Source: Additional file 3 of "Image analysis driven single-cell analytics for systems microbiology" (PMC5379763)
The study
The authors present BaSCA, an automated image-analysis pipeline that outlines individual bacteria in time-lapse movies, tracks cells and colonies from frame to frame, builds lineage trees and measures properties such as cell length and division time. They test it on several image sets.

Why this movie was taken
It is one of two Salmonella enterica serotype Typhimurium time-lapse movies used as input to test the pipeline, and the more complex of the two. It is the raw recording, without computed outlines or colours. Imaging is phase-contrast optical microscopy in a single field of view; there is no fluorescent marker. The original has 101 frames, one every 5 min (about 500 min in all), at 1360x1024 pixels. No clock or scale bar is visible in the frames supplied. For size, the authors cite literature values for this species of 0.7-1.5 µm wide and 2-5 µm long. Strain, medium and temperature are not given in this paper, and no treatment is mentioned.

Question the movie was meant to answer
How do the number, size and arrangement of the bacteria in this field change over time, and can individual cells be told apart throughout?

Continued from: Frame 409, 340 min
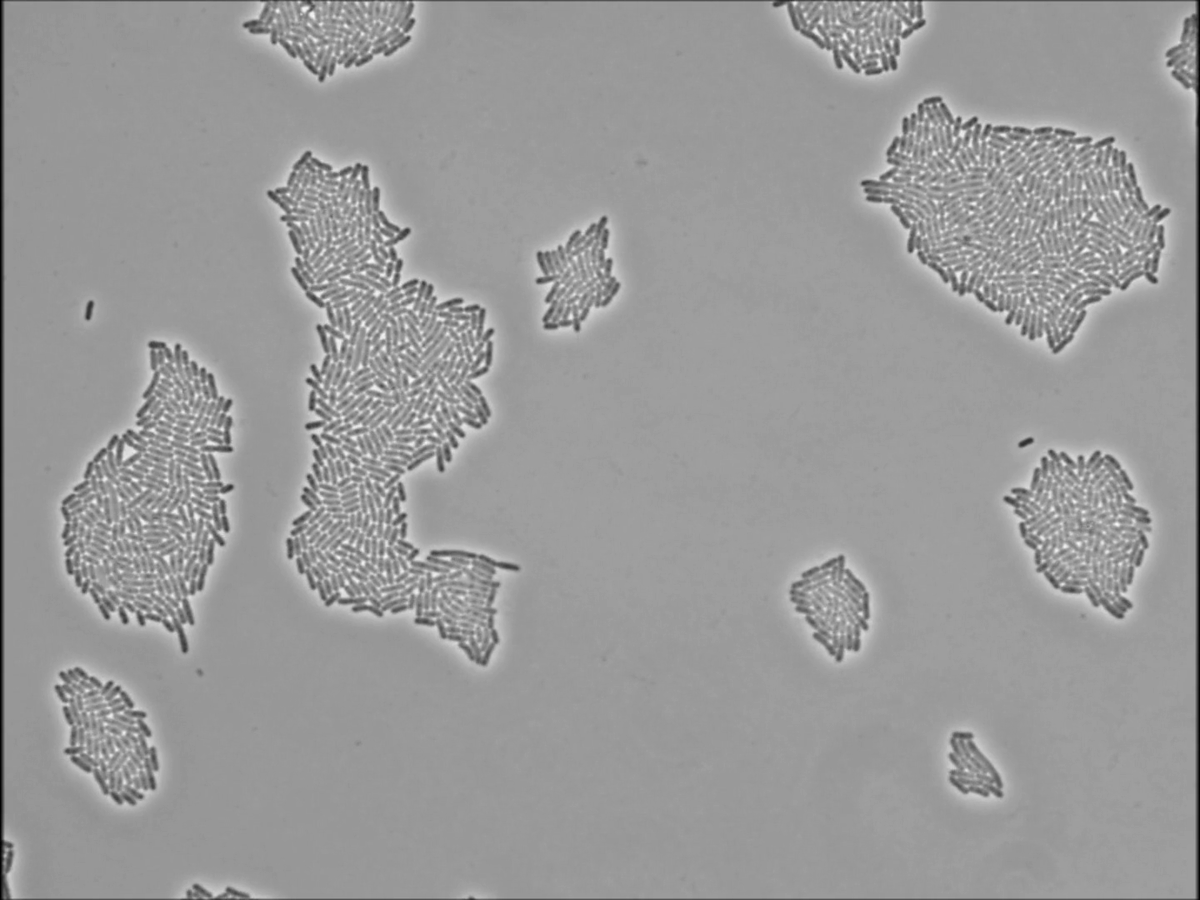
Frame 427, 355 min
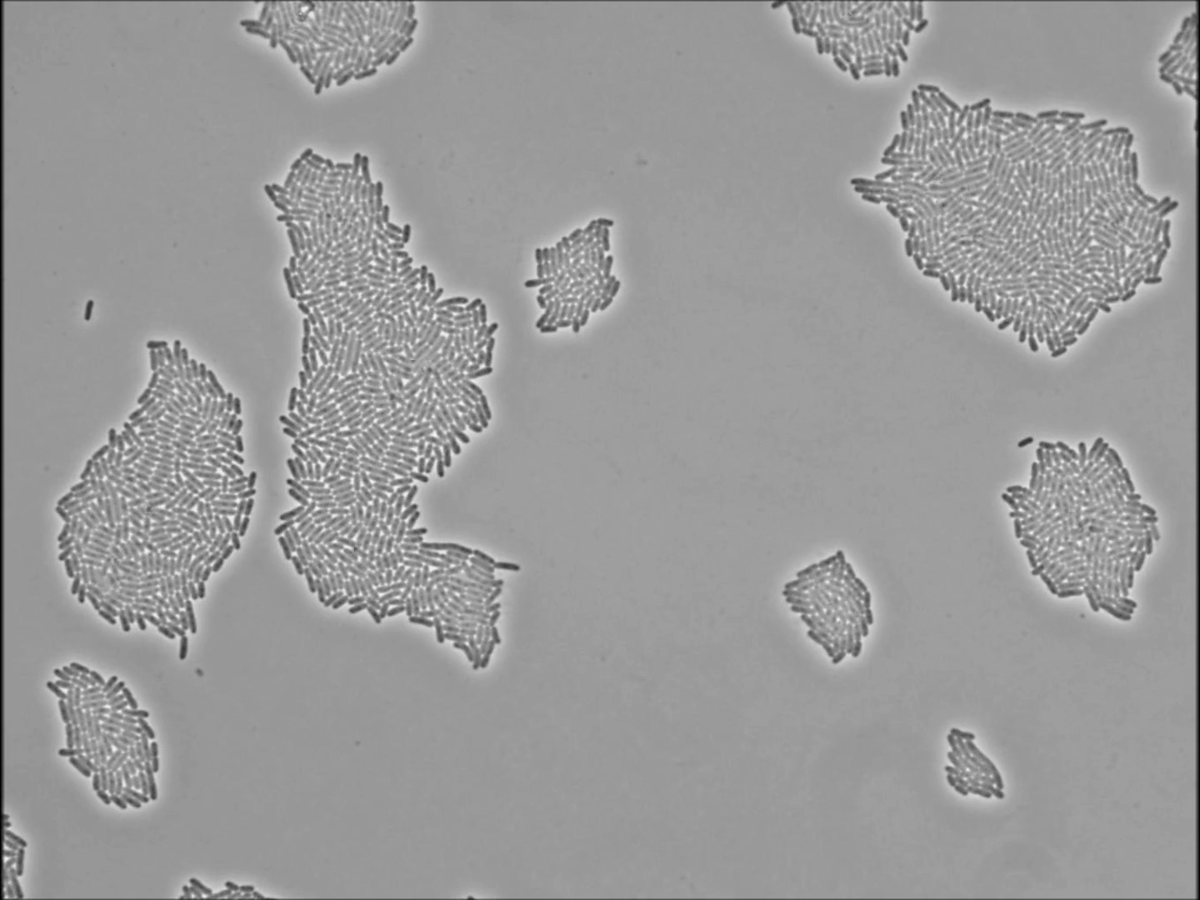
The microcolonies continue to expand, by about 14-17% in 15 min, and the leftmost cluster's triangular gap finally collapses. It is still open in the 345 min image but filled in the next, at 350 min, so the bracing suggested earlier was only temporary. So fast a closure outpaces elongation, and probably means that growth built up compression until the surrounding rods slid or rotated inward, perhaps as a septum gave way.

The same cluster's flank bulges toward the large central sheet, which is also widening, and the channel between them narrows by about half. Contact is probably next. The central sheet fills its side notches, so its former necks are fading and founder boundaries are no longer evident from its outline. The small family right of that sheet likewise fills its upper notch and becomes more compact.

The right-hand family has advanced almost to the inert short rod, which has not been visibly displaced. The crescent's outer arm still projects, and the late lower-right family keeps almost the same proportional growth as the others.

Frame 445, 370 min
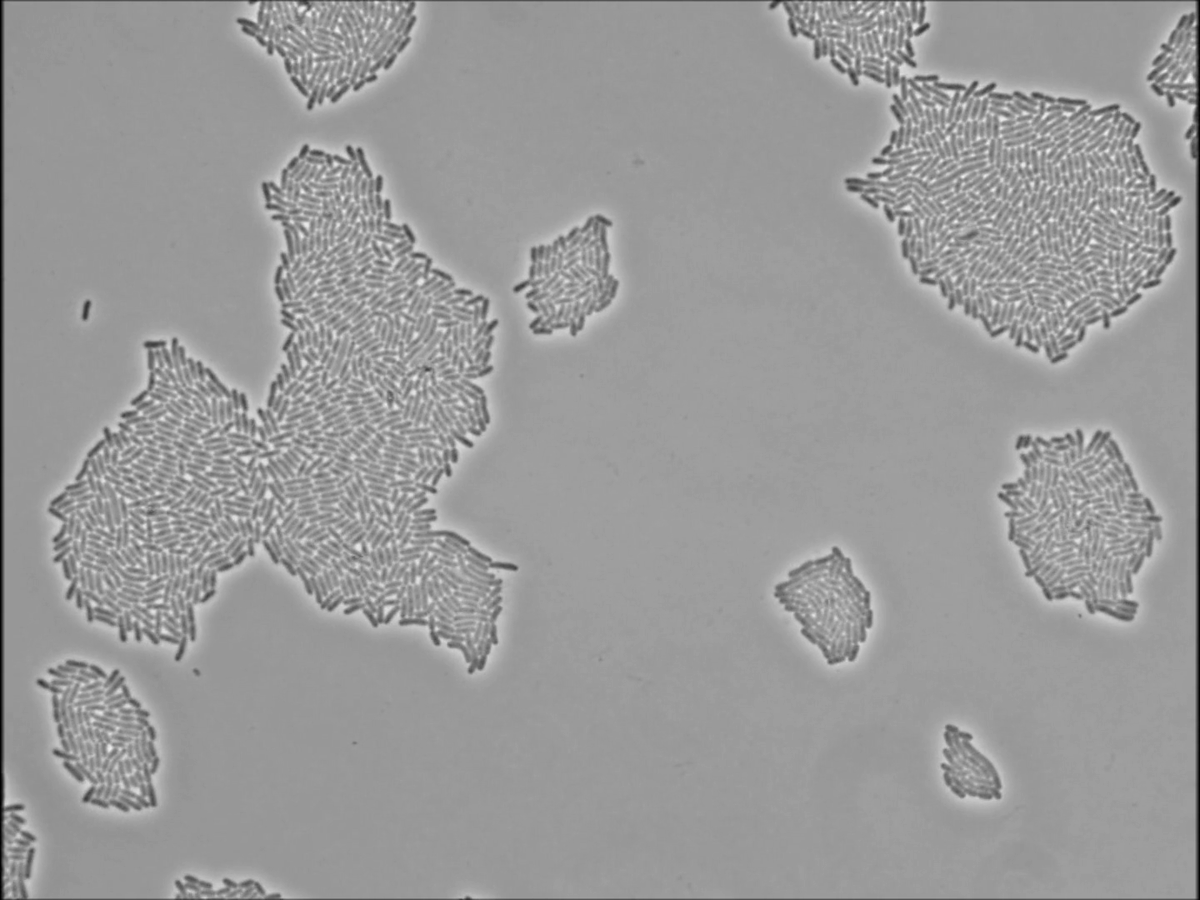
The contact expected at 355 min has happened: the leftmost cluster and the large central sheet have grown into each other. Both facing flanks advance until roughly a cell width or less separates them at 365 min. By 370 min they share a seam many cells long, and the wedge-shaped gap at the front has been filled. Elongation probably supplied the push, while rods slid and turned where the margins met. If earlier tallies hold, at least eight lineages now share this sheet, although scattered small voids still trace the newest seam.

The upper-right sheet fills its top notch by about 365 min, and its corner then reaches the family at the top edge. One rod inside it now looks unusually dark, perhaps because neighbours are tilting it out of the plane, though a dying cell could look similar.

The right-hand family has reached the inert short rod and, between 360 and 370 min, probably pivots it into line with the edge cells, where it is now hard to distinguish; the growing family moves a neighbour that does not grow. The far-left rod remains inert. The late lower-right family still grows, though it begins to lag slightly behind the others.

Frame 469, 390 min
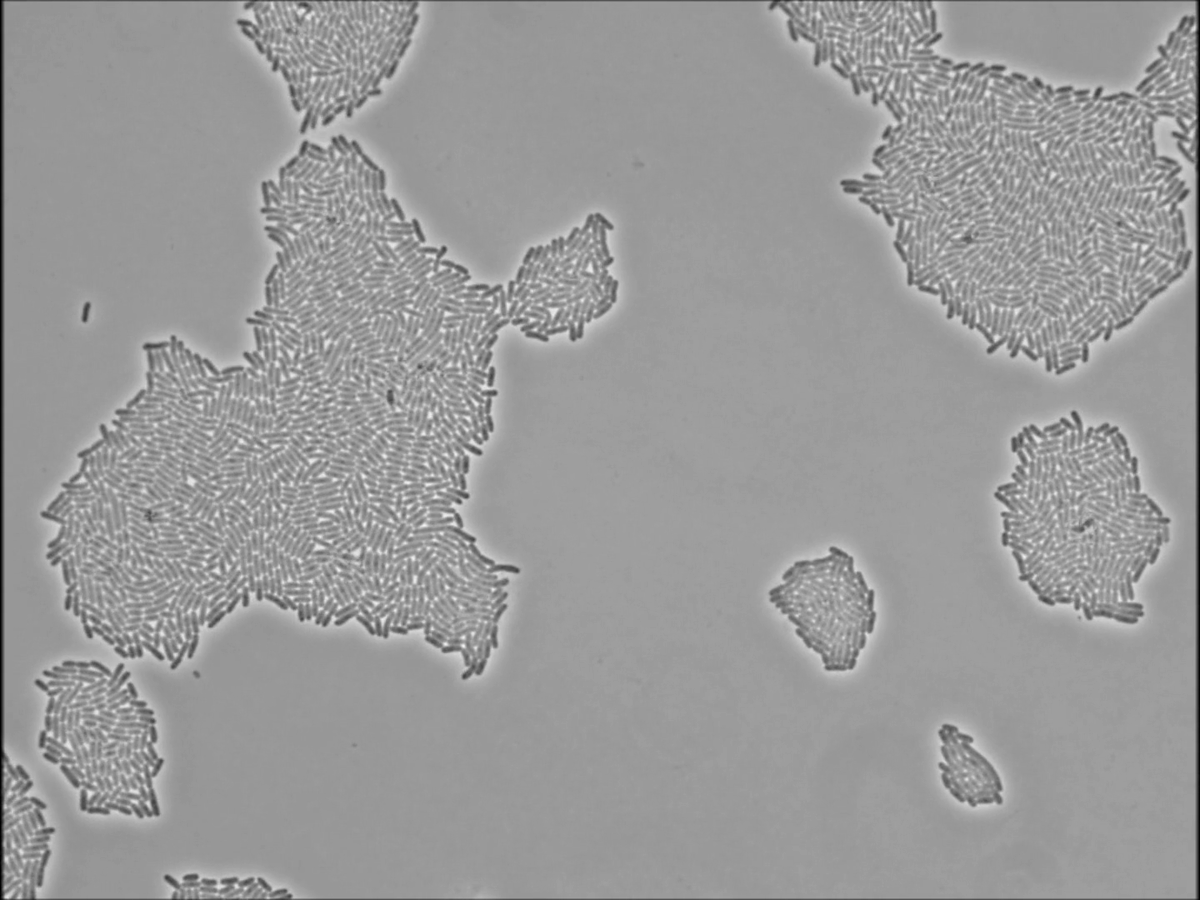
The largest sheets are probably starting to buckle out of their single layer. Dark, overlapping-looking bodies strengthen or appear inside the merged left sheet, the upper-right sheet and the right-hand family, well away from their edges, while the smallest families show none. In E. coli microcolonies under agarose, rods likewise leave the single layer near the colony centre under growth-generated forces (PMC4208374), and the same probably applies here. Several such sites in separate sheets favour tilting over isolated death for the dark rod seen at 370 min, though some dying cells cannot be excluded.

Outward growth also continues. The seam joining the leftmost cluster to the central sheet is largely erased by 380 min, leaving scattered voids as rods realign, and its upper notch then fills. That sheet touches the small family to its right by 390 min. The upper-right sheet broadens its junction with the top-edge family and reaches the right-edge cells, nearly enclosing a gap. The isolated families, including the late lower-right one, each gain about a fifth in 20 min, and the far-left rod remains inert. Overlap now adds to the difficulty of separating individuals.

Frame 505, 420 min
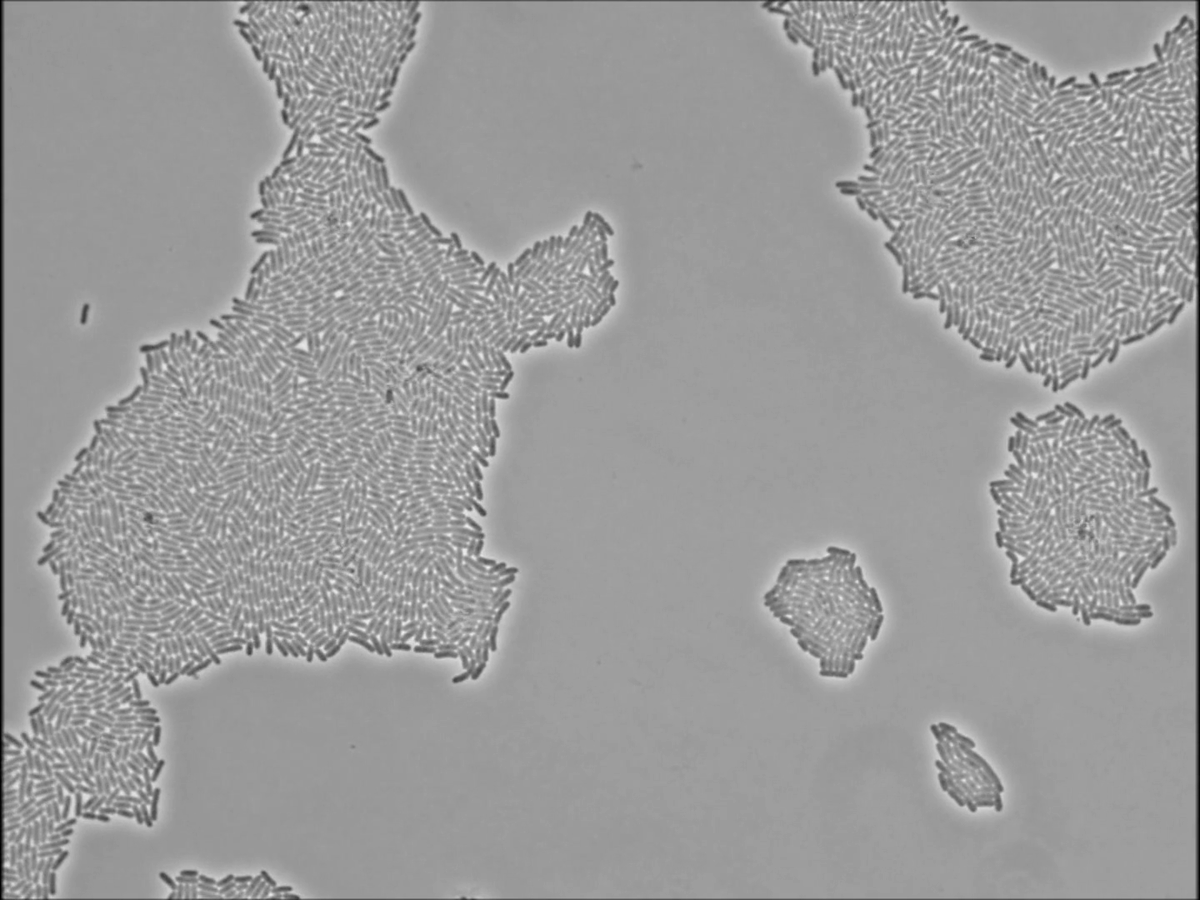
Growth is slowing again, this time gradually: the isolated right-hand, small and late lower-right families gain only about 13-17% in area over 30 min, roughly half the rate seen around 300 min. Families of very different size slow together, so a shared limit fits better than crowding, and a steady decline in a field now crowded with cells fits nutrient or oxygen depletion better than the sudden stall at 205 min did. Cells also shorten: in the authors' length map the shortest class grows from about a fifth at 375 min to nearly a third by 425 min, as expected when division outlasts elongation.

Even slow expansion now joins neighbours. The top family meets the central sheet by about 400 min. The lower-left family links to both that sheet and the corner family by about 405 min, and these junctions widen. The upper-right sheet closes its enclosed gap between 400 and 405 min and nearly reaches the right-hand family.

Interior rods are still rearranging: a triangular void opens in the central sheet around 400 min, grows until 415 min, then starts to shrink, so compression cannot be uniform. The dark sites stay small, and those at upper right fade, which weakens the 390 min reading of widespread buckling; a few tilted or dying cells are likelier. The far-left rod remains inert.

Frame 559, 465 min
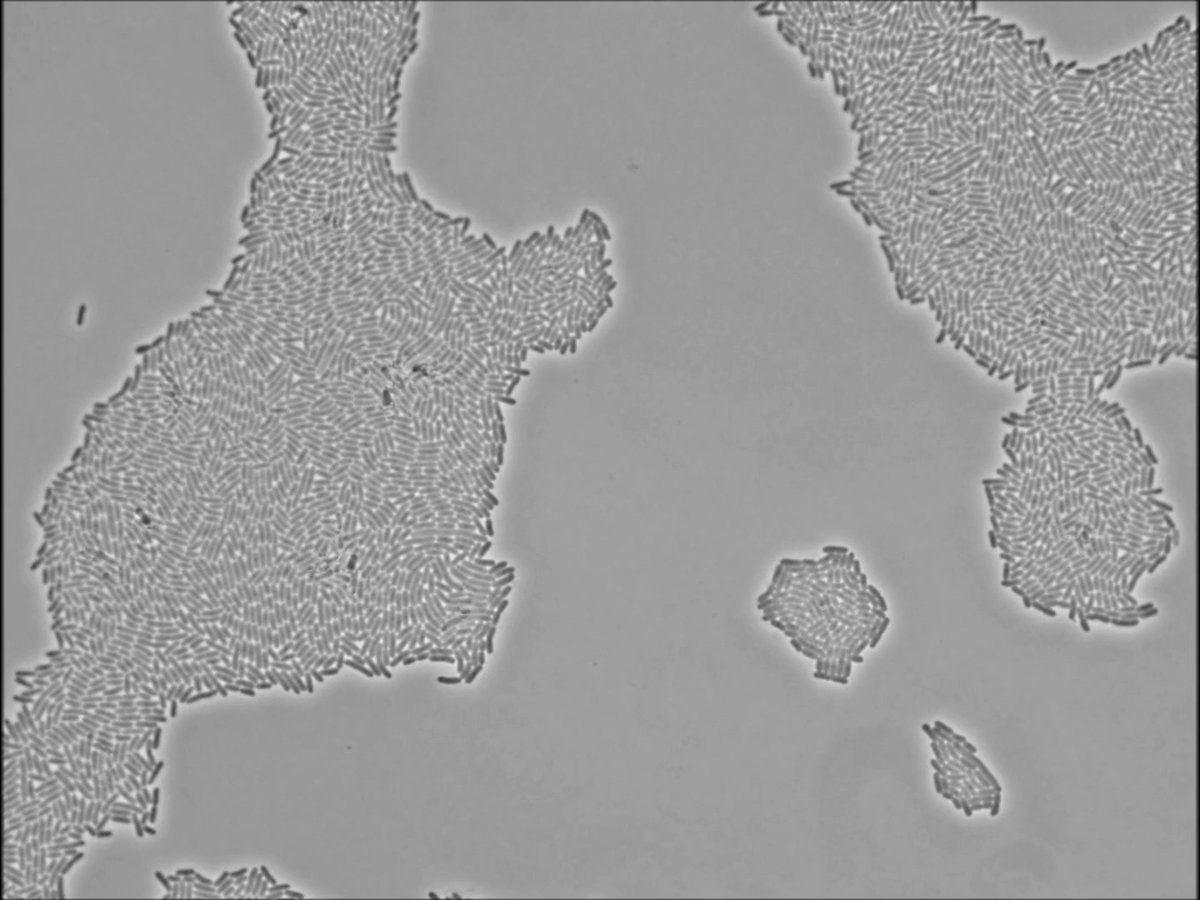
The population is slowing further: the small isolated family and the late lower-right family each gain only about 10-15% in area over 45 min, slower than before 420 min. Their similar decline still favours a shared limit, perhaps nutrient depletion, over crowding.

Even so, growth turns contacts into broad bridges. The upper-right sheet touches the right-hand family at about 430 min, and by 450 min rods pack into a neck several cells wide. The lower-left family's seam with the central sheet fills by about 442 min, while the neck to the top family widens by about half.

Inside the central sheet, the larger triangular void shrinks steadily from about 450 min and is nearly closed by 465 min, so rods are still shifting. Dark sites there intensify, and a new one strengthens from about 440-450 min. This partly revives the buckling idea I weakened at 420 min, with rods probably tilting or overlapping locally, though dying cells remain possible and the right-hand family's site fades. The far-left rod remains inert.

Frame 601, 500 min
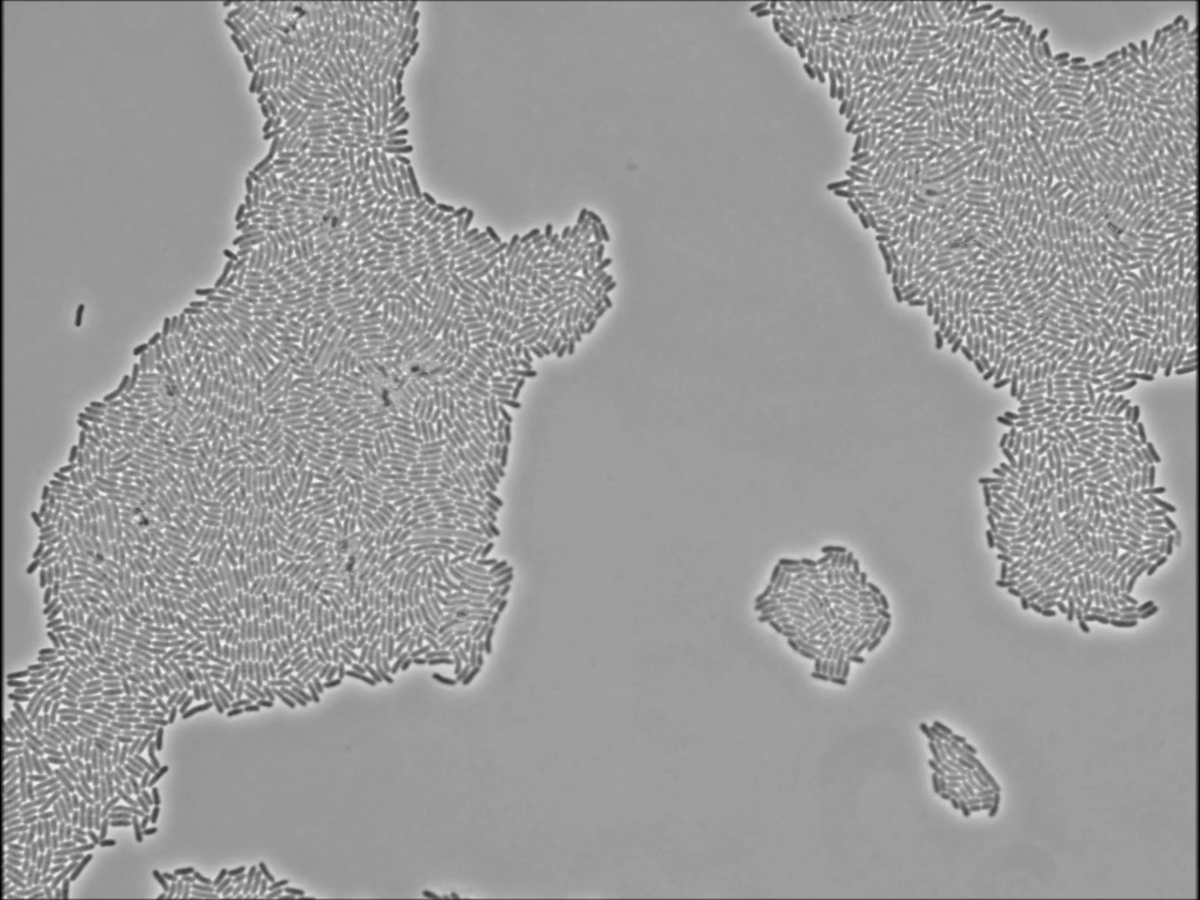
The population is close to growth arrest. Over 35 min the small isolated family and the late lower-right family each gain only about 5-6% in area, while the large sheets push their margins out by about a cell width or less. Families of every size slow together, which still fits a shared limit such as nutrient depletion.

Many rods inside the sheets are shorter than they were before 400 min, but they do not clearly shorten further here: in the authors' length map the share of short cells stays near a third from about 450 min. Division has therefore probably wound down together with growth. In other work, Salmonella and E. coli become smaller in this way as they approach stationary phase (PMC13018629).

The neck joining the upper-right sheet to the right-hand family still widens as rods fill its flanking notches. Old dark sites persist in place, those in the central sheet become somewhat larger or darker by 470 min, and a few faint ones appear, but none grows into a second layer, so locally tilted, overlapping or dying cells fit better than general buckling.

The far-left rod never grew but keeps its contrast, so it has probably not lysed. Most individuals remain visible, but founder boundaries require tracking.

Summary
Salmonella rods elongate, divide at mid-cell and remain near their sisters, so isolated founders become clonal sheets. About 20 founders first grew slowly and then accelerated; most had begun elongating or dividing by 65 min. Families then doubled roughly every 40-50 min until about 205 min, forming small files and patches (170 min). Between about 205 and 230 min the whole field nearly stopped growing, gaining only about 5-14% in 25 min, although some cells still divided. All families then recovered together, doubling every 50-65 min to about 300 min. Growth slowed again gradually, to a whole-field doubling of about two hours around 400 min and over four and a half hours around 450 min, and was near arrest by 500 min.

Elongation pushed neighbours, while new division sites probably acted as hinges that let files bend and slip. Advancing margins joined families from about 105 min, and in cascades at 310-340, 370 and 390-465 min. By 500 min two multi-founder sheets held most cells, still largely one layer thick. One rod at the far left never grew. The late lower-right family stayed smallest because it started late: it grew nearly as fast as the others until about 355 min.

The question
Partly answered. Number rises from about 20 (0 min) to, by rough area estimate, about four thousand (500 min). Size is clear only in relative terms: rods roughly double in length and divide; in the authors' length map the longest class falls from 71% to 56% of the signal during the stall (200-225 min), partly recovers (63% at 250 min), then falls from 56% at 375 min to about 42% by 450 min; without a scale bar I cannot give micrometres. Arrangement is clear: isolated rods (0 min), small families (170 min), compact colonies with some merged (280 min), and large merged sheets (355 and 500 min). Individuals are easily distinguished to about 170 min and mostly afterwards, but interior borders become hard to follow from about 250 min, and dark, possibly overlapping sites add ambiguity from 390 min. Founder identity inside merged sheets requires continuous tracking; appearance alone does not give it.

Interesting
1. Two short rods stayed inert while the small lower-right founder started late. The far-left rod kept its contrast to 500 min; the other became indistinguishable at a family's edge near 370 min, probably pivoted there by its neighbours. The far-left rod's non-growth is certain to 500 min, the other's to about 360 min; dormancy versus death is not settled. A viability dye, fresh medium and single-cell regrowth would separate them.

2. Growth slowed twice, and families of very different size slowed together each time. The first slowdown was abrupt and reversed within about 25 min, so depletion is an unlikely cause; a passing change in temperature, light or oxygen, or an uneven recording interval, could explain it. The second was gradual and lasting, with cells becoming shorter, which fits nutrient or oxygen depletion and entry toward stationary phase. I am confident of both slowdowns, less so of their causes. Logged temperature and image times, altered illumination, and medium perfusion would test them.

3. Sheets reshaped abruptly between successive 5-min images: one family opened and refolded (165-175 min), another collapsed into staggered cells during the growth stall (215-220 min), and a void closed (345-350 min), all faster than elongation allows. Stored compression released at septa is plausible, with moderate confidence. Membrane and FtsZ labels with faster imaging would test it; z-stacks plus a death dye would show whether later dark sites are tilted or dying cells.

